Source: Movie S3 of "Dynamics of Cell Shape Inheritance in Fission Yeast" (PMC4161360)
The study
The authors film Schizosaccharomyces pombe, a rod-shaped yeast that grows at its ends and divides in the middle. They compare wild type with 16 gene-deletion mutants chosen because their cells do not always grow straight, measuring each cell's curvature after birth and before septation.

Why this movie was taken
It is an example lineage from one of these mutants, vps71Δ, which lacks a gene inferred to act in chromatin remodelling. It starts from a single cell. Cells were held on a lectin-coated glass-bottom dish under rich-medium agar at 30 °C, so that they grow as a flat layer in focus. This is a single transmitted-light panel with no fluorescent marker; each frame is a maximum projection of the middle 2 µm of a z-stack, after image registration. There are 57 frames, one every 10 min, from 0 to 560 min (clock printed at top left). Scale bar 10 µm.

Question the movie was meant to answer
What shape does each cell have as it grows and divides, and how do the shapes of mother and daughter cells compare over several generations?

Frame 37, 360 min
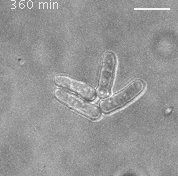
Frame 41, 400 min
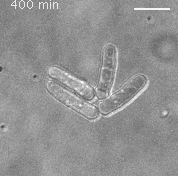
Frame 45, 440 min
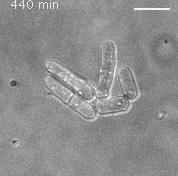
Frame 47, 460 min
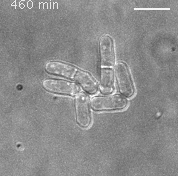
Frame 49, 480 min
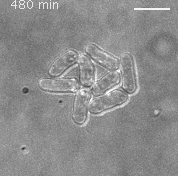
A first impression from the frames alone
A bend hidden during growth reappears within 10 min as the neighbour separates. Seen: the inherited bend flattens to near straight by 400 min while the cell lies against a parallel neighbour. Between 450 and 460 min it returns to about 25 degrees, in the interval when that neighbour splits and folds. This is too fast for tip growth. Inference: the cell was held elastically straight, or rolled so that the bend left the image plane. In either case, a straight outline in a crowded field need not mean corrected shape. A push from the separating pair could instead have made or enlarged the bend.

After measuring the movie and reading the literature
Dividing neighbour probably pushes a septating yeast cell bent
In one yeast cell that was itself about to divide, a sudden bend appeared as its neighbour split; it is better read as a push followed by the cell's own division than as an old hidden curve springing back.

Not tested first: cause. There is no 3D shape, no force and only one frame per 10 min, and everything below concerns one cell and one event.

The first reader saw an inherited bend flatten while a cell lay beside a straight neighbour, then return as that neighbour divided. The movements are there, but they are best read as two different bends.

The early bend is a shoulder in the half nearer the colony centre. The whole-cell bend falls from about 20° after birth to about 15° at 340-370 min and 0-8° at 400-450 min. The shoulder does not vanish: the upper wall of that half stays bent by 15-27° before, 23° during and 19-28° after the event. Its lower wall is less clear and sometimes reverses, so the mid-line there is noisy (2-16°), which leaves room for some true local flattening. Persistent inherited wall with straightening by tip growth is what the source paper describes.

The second bend is new. A faint septum already divides the cell at 450 min. From 450 to 460 min its left half turns by 20° while the neighbour's left daughter turns by 27° in the same direction, and its right half keeps its axis. The neighbour's fold corner ends up by the concave side, and the left tip hardly moves. This looks like a rod pushed at mid-length. From 460 to 470 the left half turns another 26° but the neighbour's daughter only 8°, so this later part is better given to the cell's own septum opening; by 480 min the daughters are apart. The bend reaches 49°, more than twice any earlier value.

Elastic release or rolling would have to explain a shoulder visible throughout. Rolling can reveal a bend but cannot enlarge it. A partial elastic return at 460 min is not excluded: the vertex lies about 2 µm from the septum on the shoulder side, and 27° is close to the earlier 20°.

By eye, 0 of 5 other movies show a flatten-and-return cycle. Parallel pairs divide without a partner springing bent; one septated mss116Δ cell above a folded pair kinks just before dividing. None was measured.

What is left is small: in one cell, the outline changed from straight to strongly bent in 10-20 min, after septation had begun, beside a folding neighbour. The authors score curvature before septation, so this need not affect their counts. I found no report of the event, but it is ordinary colony mechanics. Low interest.

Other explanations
1. Elastic release of a bend held straight, about 12% as main cause at 460. For: same convex side, 27° near the early 20°, vertex on the shoulder side, fast, right-half mid-line bend lowest (2-14°) when pressed. Against: shoulder on the upper wall stayed visible; left half's turn matches the neighbour's; overshoot at 470.
2. Rolling out of and back into view, about 4%. For: the paper notes rare slight rotations. Against: the shoulder stays in profile at 390-450; rolling cannot raise a bend above its true value, and none near 49° was seen before. No z-stack, so not excluded.
3. The cell's own septum splitting alone at 460, about 9%. For: it clearly dominates at 470-480. Against: at 460 the septum line looks intact and the vertex is off it.
4. Tracing or registration error: angles within a frame do not depend on registration, and the jump of 20° then 22° exceeds the ±5-7° scatter. Tip growth alone is too slow for the jump.

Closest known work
Nearest paper opened: the source, PMC4161360. Same: an inherited curved wall piece persists while tip growth straightens the whole cell. Different: it does not, in the passages read, treat a neighbour bending a septated cell.
Seen only as search openings, not opened: PMC3879274 (filamentous E. coli deformed in a microfluidic device; controlled force, other organism), PMC4618311 (fission-yeast wall elasticity and growth domains), PMC13484413 (theory of shape memory in growing rods). 
Left as new: only one example of a probable neighbour push on a septated cell. Six searches found no direct precedent, which is a weak test.

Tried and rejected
Two tracing runs failed on array shape, fixed in a check. Upper-wall traces at 290-330 min partly jump to the outer halo; the 410 and 430 min traces missed the shoulder; half-cell traces at 460-480 and 530 have widths near 5 µm, so are approximate. Tests the claim needs and which cannot be run on this file: z-stack outlines (rolling), sampling in seconds (order of push and bend), removal of the neighbour (force). Measuring the S5 analogue was possible in principle but was not done before the call limit. Treating the whole 450-480 min bend as neighbour-driven was rejected, as rotation rates stop matching after 460.

